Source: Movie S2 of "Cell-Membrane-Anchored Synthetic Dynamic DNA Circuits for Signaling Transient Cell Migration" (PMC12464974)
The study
The authors attach four DNA components to living MCF-7 human breast cancer cells through an aptamer that binds the Met receptor. An added DNA fuel strand (T1′) is designed to rearrange the components, and a nicking enzyme (Nt.BbvCI) to cut the fuel. They test whether this affects Met signalling and cell movement.

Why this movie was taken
Movies S1–S4 go with the single-cell tracking, in which cells were followed in successive 2 h intervals before and after fuel was added. Which interval or condition this file shows is not stated. It is a single greyscale panel, apparently transmitted light, with no visible fluorescence, labels, clock or scale bar; 80 frames, 512 by 512 pixels. Frame interval and scale are not given.

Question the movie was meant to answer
How do individual cells carrying the circuit move over the recorded period?

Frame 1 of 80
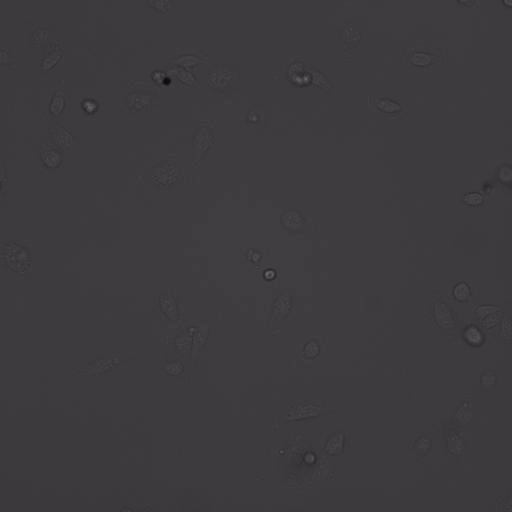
These are MCF-7 breast cancer cells adhering to a surface, where they crawl by pushing out actin-driven protrusions, gripping the substrate through integrins and pulling the rear forward. Met, a receptor tyrosine kinase, can tune that cycle: in other epithelial cells its ligand HGF brings receptors together, they phosphorylate each other, and signals through ERK, PI3K and Rac favour spreading and scattering. Here an aptamer anchors the DNA circuit to Met, so fuel-driven rearrangement could change how receptors are grouped, and Nt.BbvCI, by cutting the fuel, should make that change temporary. The DNA and Met are invisible in this unlabelled view, so cell movement is the only readout, and whether fuel is present is not stated.

The cells are sparse, mostly single or in twos and threes, although MCF-7 typically grows in cohesive islands; this leaves them free space to move. Most are flattened and so thin that they barely show, some oval and a few drawn out into spindles, which suggests polarity but not yet migration. A minority are compact and refract strongly, like the small round cell near the centre; they are weakly attached, preparing to divide or dying, and one frame cannot say which.

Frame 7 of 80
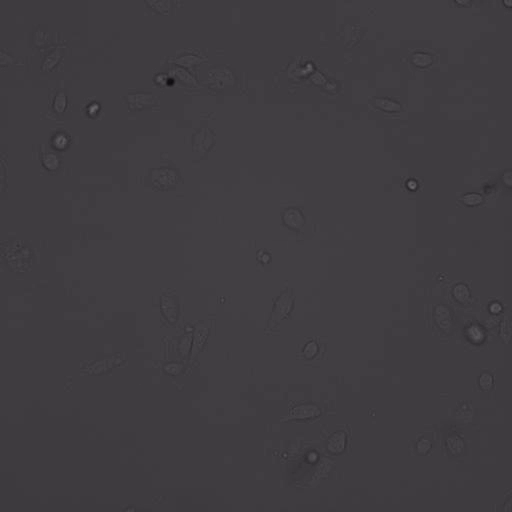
Most attached cells hold their ground, remodelling their edges without covering distance: the oval cells above right of centre barely shift, and one below the centre is a spindle with a thin lower tail, which was already faintly present at the start, so its ends are anchored rather than newly crawling.

The largest displacement is not migration. The small round cell near the centre slides many diameters across open substrate with no protrusion or change of shape, fastest around frames 3–4, then slowing. A fainter round body above it speeds up and slows in step, then comes to rest against a spindle cell, so moving medium probably carried both. That settles the earlier doubt about the central cell: it is unattached, and its track would say nothing about Met-driven motility.

Two other cells lose their spread shape abruptly. Near the left edge a flat cell becomes a ball between frames 5 and 6, with a fringe of small blebs on one side at frames 6–7. In the right-hand cluster the upper of two flat cells disappears as a small refractile ball takes its place at frame 7, so it probably rounded up there rather than drifted in. Mitotic rounding would raise cortical actomyosin tension and loosen adhesions, but collapse within one frame, with blebs, also fits detachment or early death; shape alone cannot yet decide.

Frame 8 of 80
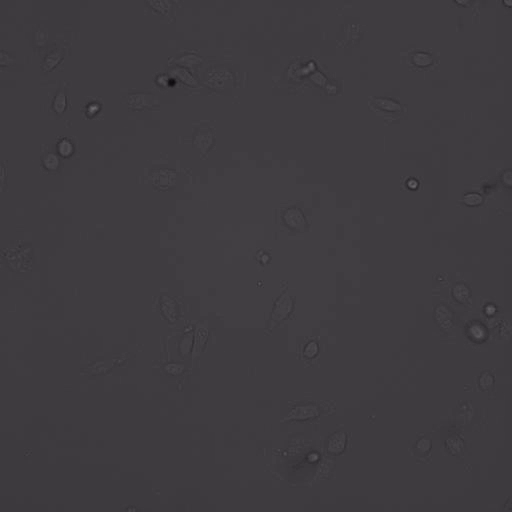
The cell that balled up near the left edge stays compact but loosely held. It shifts about half its diameter toward the round cell below, becomes slightly oval and refracts less strongly, which suggests that few adhesions still hold it and that it was nudged rather than crawled. A faint darker bar crosses its middle at frames 7–8. In a mitotic cell that could be chromosomes on a metaphase plate, but the detail is too coarse to say so, and the blebs that fringed it just after rounding leave detachment or early death equally open. The small ball in the right-hand cluster also stays round and nearly in place.

Attached cells still gain no ground. The spindle below the centre keeps its thin lower tail without advancing, so the tail is acting as an anchor or trailing fibre, not as a leading edge. The drifting cell has almost stopped, so the flow that carried it has slackened for now.

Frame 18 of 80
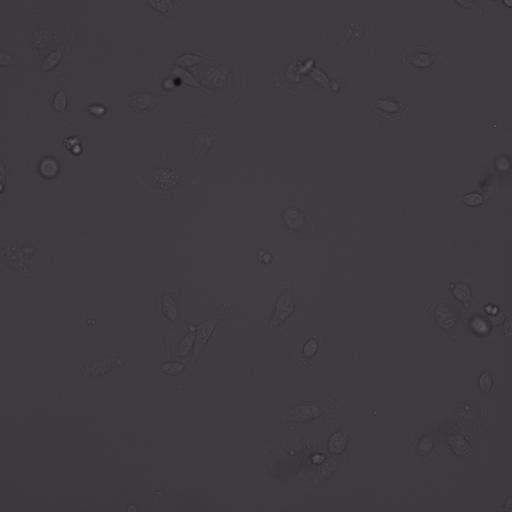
Two compact cells now look more like dying cells than dividing ones. The upper of the left-hand round pair shrinks but stays whole until about frame 13, then breaks into unequal, granular lobes by frame 18. That fits apoptotic blebbing, in which caspase-cleaved ROCK1 drives forceful actomyosin contraction and blebs (in other cells, PMC8087448), better than two equal daughters. In the right-hand cluster, the small ball that replaced a flat cell elongates around frame 13 and becomes two-lobed by frame 15. Its small size favours fragmentation, though cytokinesis remains possible; the larger round cell beside it stays whole.

The lower left cell of the pair rounds up into a larger disc, gaining a sharp, regular outline by frame 15, either entering mitosis or detaching.

Attached cells reshape their edges but barely travel. The clearest change is in the spindle beside the dark particle, which draws out a thin process from about frame 10. The drifting cell that began near the centre speeds up again after frame 8 and is gone by frame 13, probably carried out of the field, so the flow had only paused.

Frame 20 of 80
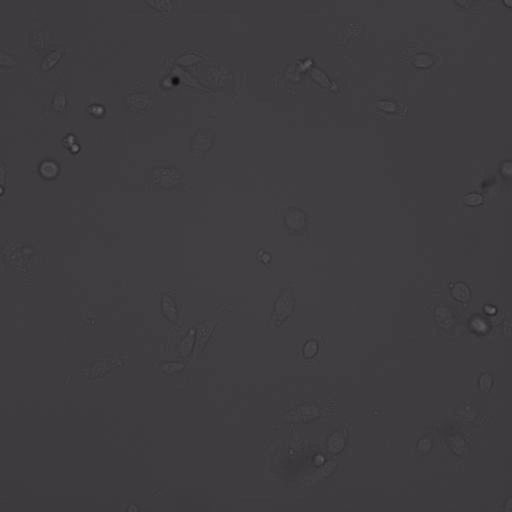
The dying cells keep changing shape, while the attached cells remodel their edges without travelling. In the fragmenting cell of the left-hand pair, the granular cluster resolves into a short chain of unequal lobes, as expected if actomyosin contraction is still driving apoptotic blebs. The small two-lobed cell in the right-hand cluster becomes lopsided by frame 20, one lobe bright and the other dim. Daughters in cytokinesis should stay nearly equal, so this further favours blebbing, although a tilt out of focus could look similar. The compact cell near the centre has been lumpy since the first frame and stays put, so it too may be dying.

The round cell beneath the fragmenting one keeps its smooth outline and place, with no cleavage furrow, so mitotic arrest, ordinary mitosis and simple detachment all remain possible.

The spindle beside the dark particle keeps lengthening its thin process while its body stays where it was, so extension and body movement are uncoupled in this cell. The flat cell just above the centre holds its place with only slight changes of outline.

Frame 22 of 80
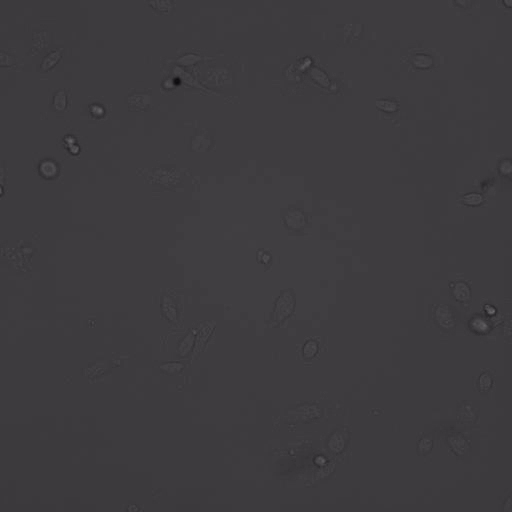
One attached cell is extending a lasting protrusion without travelling. The spindle beside the dark particle shows a long, thin process by frame 22; it has lengthened over about a dozen frames rather than appearing at once, so this is real growth or stretching of a trailing fibre, not just better-resolved edges. Its body has not followed, so the process holds some grip without enough traction or rear release to move the cell.

The oval cell toward the upper right carries a faint thin edge along its outer flank through frame 21, probably a ruffling lamellipodium. It fails to resolve at frame 22, but a single-frame loss of so faint an edge is too little to call a withdrawal.

The lobed cell of the left-hand pair stays a short chain in place, neither respreading nor separating into two daughters, so dying remains the better reading. In the right-hand cluster the lopsided cell draws its lobes into one compact, uneven body instead of parting into daughters, which also argues against division. The round cell beneath the left-hand chain still shows no furrow, and the lumpy central cell holds its position.

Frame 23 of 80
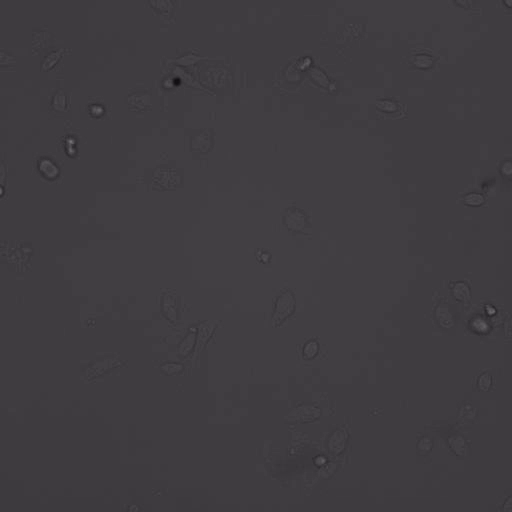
The round cell of the left-hand pair has probably entered anaphase. Within one frame it goes from a smooth disc to a capsule, with perhaps a slight narrowing at its waist, while staying in place. In dividing cells, spindle elongation pushes the poles apart as cortical actomyosin gathers at the equator to form the cleavage furrow, and this quick lengthening along one axis fits that sequence. It makes simple detachment or lasting mitotic arrest less likely, but two equal daughters must still appear to confirm division.

Its lobed neighbour pulls into a tighter, straighter chain of unequal lobes, still more like a dying cell's fragments than a dividing pair.

The oval cell toward the upper right shows its thin curved edge again, so its lamellipodium has probably persisted, the edge simply dropping below what the image resolves at frame 22. Its body, like the other attached cells, has not travelled, so this edge activity still adds almost nothing to the tracks.

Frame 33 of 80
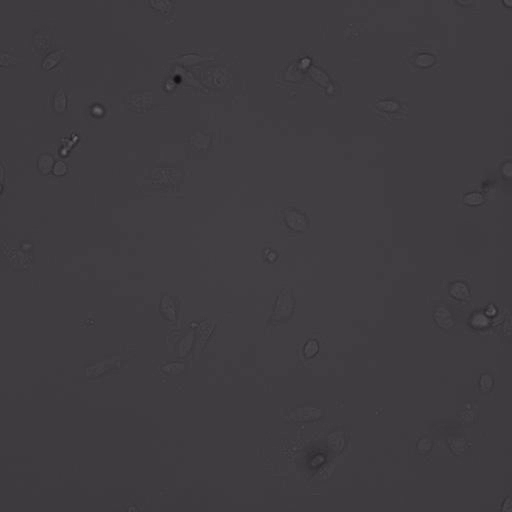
The smooth round cell of the left-hand pair has divided, which confirms the anaphase reading and rules out simple detachment. One frame after the capsule, at frame 24, an actomyosin ring has already pinched it into two lobes, and both halves then bleb vigorously to frame 26 before smoothing by frames 27–28. Blebbing at the poles is normal in cytokinesis: tension in the cortex raises pressure and pushes membrane off it (PMC8654997). Unlike the neighbour's lobes, these blebs are reabsorbed and two daughters of similar size remain. By frame 33 both have lost the mitotic brightness and match the contrast of nearby attached cells, so cortical tension has relaxed and they have flattened at least partly. In other human cells furrowing begins about 90 s after anaphase onset (PMC5673306), so frames are probably a minute or more apart. The daughters' small offsets come from division, not crawling.

The lobed neighbour stretches into a longer, thin beaded string by frame 33, further support for apoptotic fragmentation. In the right-hand cluster the small compact cell stays a single body against the larger round one, yielding no daughters.

Among the lower cells, the bright round one becomes oval and briefly two-lobed from frame 28, then dims within a dark surround; rounding, death or a focus shift could explain this. The long process of the spindle beside the dark particle persists, but attached cells still scarcely travel.

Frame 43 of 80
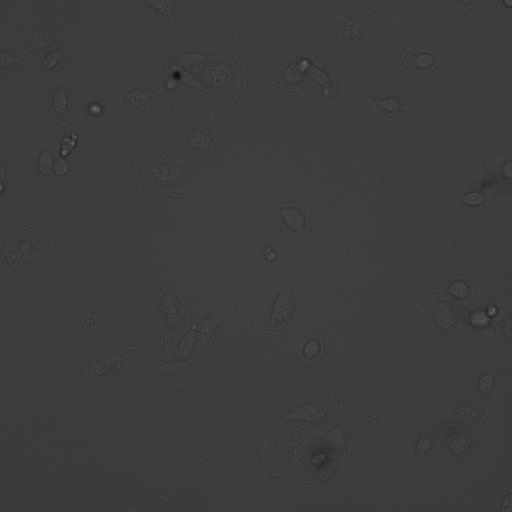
The attached cells shift their polarity without yet turning it into travel. The spindle below the centre draws its lower tail in and is nearly oval by frame 38; by frame 41 its upper end is broad, outlined by two edges that look like points, and a thin tail shows again below. It probably pushed out a wide actin-driven front, but the body barely advances, so new grip or sustained traction seems to be missing. The cell just above the centre sharpens one corner into a teardrop, also in place, and the lower of the two upper-right oval cells begins to show a point on its inner flank from about frame 36.

The two daughters remain pressed together, the larger now clearly oval and both as faint as their attached neighbours, so partial respreading has held without going further. Their dying neighbour's beaded string gathers into a shorter, wider clump, more like loosely attached fragments being rearranged than a cell recovering.

The bright cell among the lower group is a single compact body again at frames 35–38, then dims within a dark surround at frames 41–43. It has produced no daughters, so its brief two lobes were probably not division; rocking or a focus change fits this repeated dimming better.

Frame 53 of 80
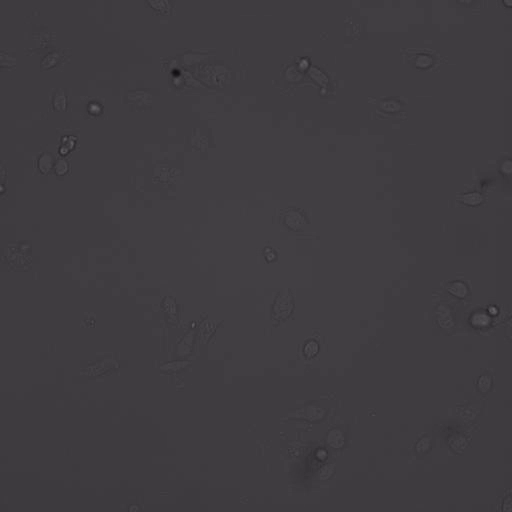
The attached cells keep repolarising, but their bodies still barely travel. The spindle below the centre keeps its broad upper end, its two bordering edges still visible at frames 45–52 with little resolved between them, while its lower tail shortens. The two points I noted were therefore probably the margins of one wide, thin front rather than competing protrusions, and even this longer-lived front gains too little traction to move the body. The cell just above the centre loses its teardrop corner and rounds up slightly, with a thin edge now on its opposite flank. In the right-hand cluster, the upper oval cell draws out a point on its outer side, and a round cell toward the lower right becomes a short spindle. Both are probably starting to polarise.

The two daughters stay oval to round and in contact, having stopped short of further spreading. Their dying neighbour stays a compact group of lobes, and the lumpy central cell also stays lobed and in place. The small compact cell in the right-hand cluster has smoothed into a single ball, which removes the last hint that its earlier lobes were daughters. The bright cell in the lower group likewise persists as one compact body.

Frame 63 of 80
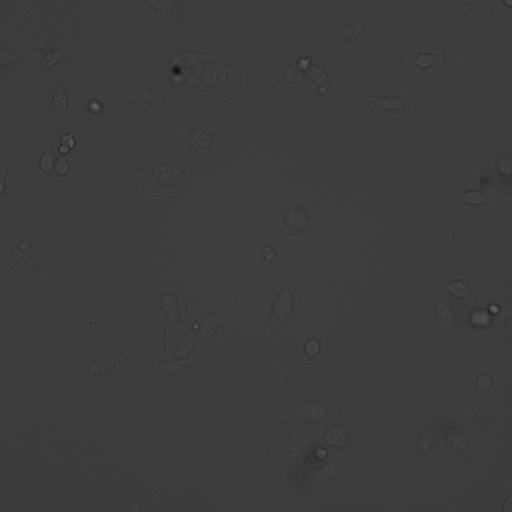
The attached cells keep breaking and rebuilding polarity, and most new protrusions still fail to become travel. In the right-hand cluster, the upper oval cell has largely lost its outer point, and the short spindle toward the lower right is small and rounded again, so the polarisation I inferred for both did not last. Probably their protrusions gained too little lasting integrin grip to pull the body forward.

The spindle below the centre narrows again and redraws a lower tail, while the cell above the centre becomes rounder and blunter. The lower of the two upper-right oval cells shows its inner point most clearly at frames 58 and 63, so a process first seen some twenty frames earlier keeps extending at the same place. The spindle beside the dark particle has instead lost its long thin process, its end now short and broad, without its body having followed. None clearly advances.

The daughters still touch, the larger now narrower and lens-shaped, like the attached spindle above it, perhaps a step toward a polarised interphase shape. Their dying neighbour's lobes realign into a tighter chain in place, consistent with loosely held fragments.

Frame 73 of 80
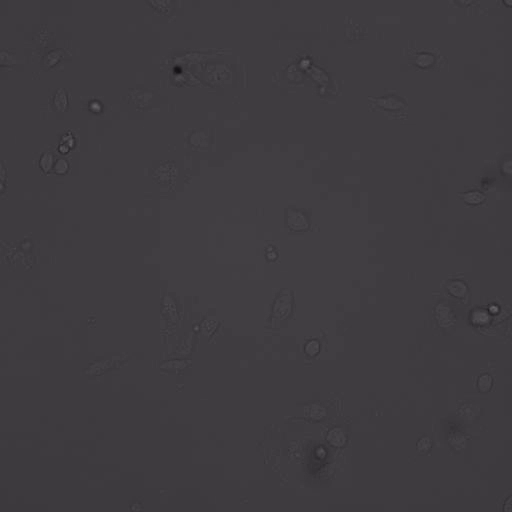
The attached cells are still cycling through polarity in place, though one protrusion has lasted longer than most. The lower of the two upper-right oval cells keeps a point on its inner flank at frame 73, and a thin curved edge runs along its lower flank as well. The body does not follow, so the protrusion probably holds some grip without enough traction or rear release to move the cell. The cell above the centre regains an angular upper corner. The spindle below the centre keeps its broad upper end and lower corner, and the oval cell above the right-hand cluster keeps a nearly unchanged outline, so some attached cells are simply quiet.

The larger daughter tapers further to a lower point while still beside its rounder sister, so the two are taking different shapes after division. Their dying neighbour's lobes bunch into a lumpier clump, and the central cell's two lobes shift only slightly, so neither shows recovery.

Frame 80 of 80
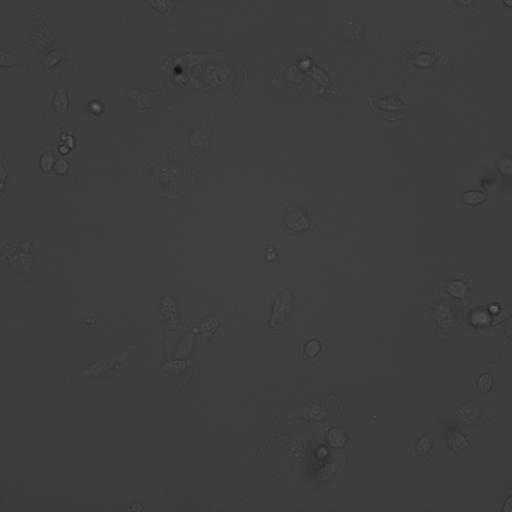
The attached cells end the recording as they spent it, rebuilding their edges without carrying their bodies along. The lower of the two upper-right oval cells still holds its inner point at frame 77 and has shortened it by frame 80, while thin curved edges show along its lower flank. Narrow and broad protrusions therefore coexisted here, and neither gained the traction to move the cell.

The larger daughter has a blunter lower end and is oval again beside its sister, so its taper was reversible; both stay as faint as attached cells but spread no further. Their dying neighbour's lobes and the lumpy central cell rearrange slightly in place, with no sign of recovery.

Across this movie, active edges rarely become sustained travel. Eleven cells that could be followed throughout end a median of about a tenth of a body diameter from where they began, and at most about a third, whereas the drifting cell crossed some thirteen attached-cell diameters before leaving. Without the fuel condition or a matched control, that low motility cannot be attributed to Met or the circuit.

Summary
Sparse MCF-7 cells sit on a substrate where crawling requires actin protrusion, integrin grip, contractile traction and rear release. Met signalling can promote that cycle in other epithelial cells, but neither Met nor the DNA circuit is visible here. Throughout frames 1–80, attached cells formed points, thin processes and ruffled edges, some lasting twenty frames or more, while their bodies stayed almost in place, so protrusion probably lacked enough traction or rear release. The largest displacements came early (frames 1–12), when two round cells slid without protrusions, probably carried by moving medium; one lodged against a spindle and the other left the field.

In the left-hand pair, the upper cell collapsed from flat to round within one frame (5–6), broke into unequal lobes between frames 13 and 18 and never recovered, most likely apoptosis. The lower cell rounded up by frame 15, lengthened at frame 23, was pinched in two by frame 24, blebbed to frame 26 and left two smooth daughters by frames 27–28. They lost their mitotic brightness by frame 33, matching attached neighbours, then stayed oval and side by side to frame 80. Real times are unknown because the frame interval is not given.

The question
Partly answered. Attached cells move very little: eleven that could be followed throughout, corrected for overall drift, end a median of about a tenth of a body diameter from their start, and at most about a third. Drifting cells (frames 1–12), the dividing pair (frames 23–28) and the collapsing or fragmenting cells should be excluded or analysed separately, because their displacements are not migration. Without scale or frame interval no speed follows. The companion movies show other fields, where the five to eleven cells followed in each also shift by only about a tenth of a diameter over some 34 frames; their conditions are unstated and frame numbers differ (39, 40 and 80), so they are not matched controls. The movie cannot show whether the circuit, fuel or nicking enzyme affected movement.

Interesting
1. Protrusion without travel. The lower of the two upper-right oval cells shows curved edges in most frames and an inner point on and off from about frame 36, and the spindle beside the dark particle extends a long process over frames 10–25 and later loses it, yet neither body follows. Adhesions may turn over before they transmit traction, or the rear may not release. The observation is fairly sure; the mechanism is a guess. Image actin and paxillin with traction force microscopy, with and without fuel or HGF.

2. Incomplete respreading after division. The daughters flatten enough by frame 33 to match their neighbours' contrast, but then spread no further to frame 80. Since many attached cells here are just as compact, this may reflect weak adhesion of the whole culture, perhaps related to substrate, handling or aptamer-bound Met, rather than division. Confidence is low, with one division and unknown timing. Time respreading in many divisions, with untreated and scrambled-aptamer controls.

3. Abrupt collapse and early fragmentation. Two flat cells became balls within single frames (5–6 and 6–7) and were lobed by frame 18. The left-hand one stayed fragmented; the small right-hand one drew its lobes back into a single ball by about frame 48 and gave no daughters. Death is likely for the first and probable for the second, from handling or possibly altered Met survival signalling; the cause is unknown. Add annexin V and a caspase-3/7 reporter, comparing circuit-bearing cells with mock-handled ones.

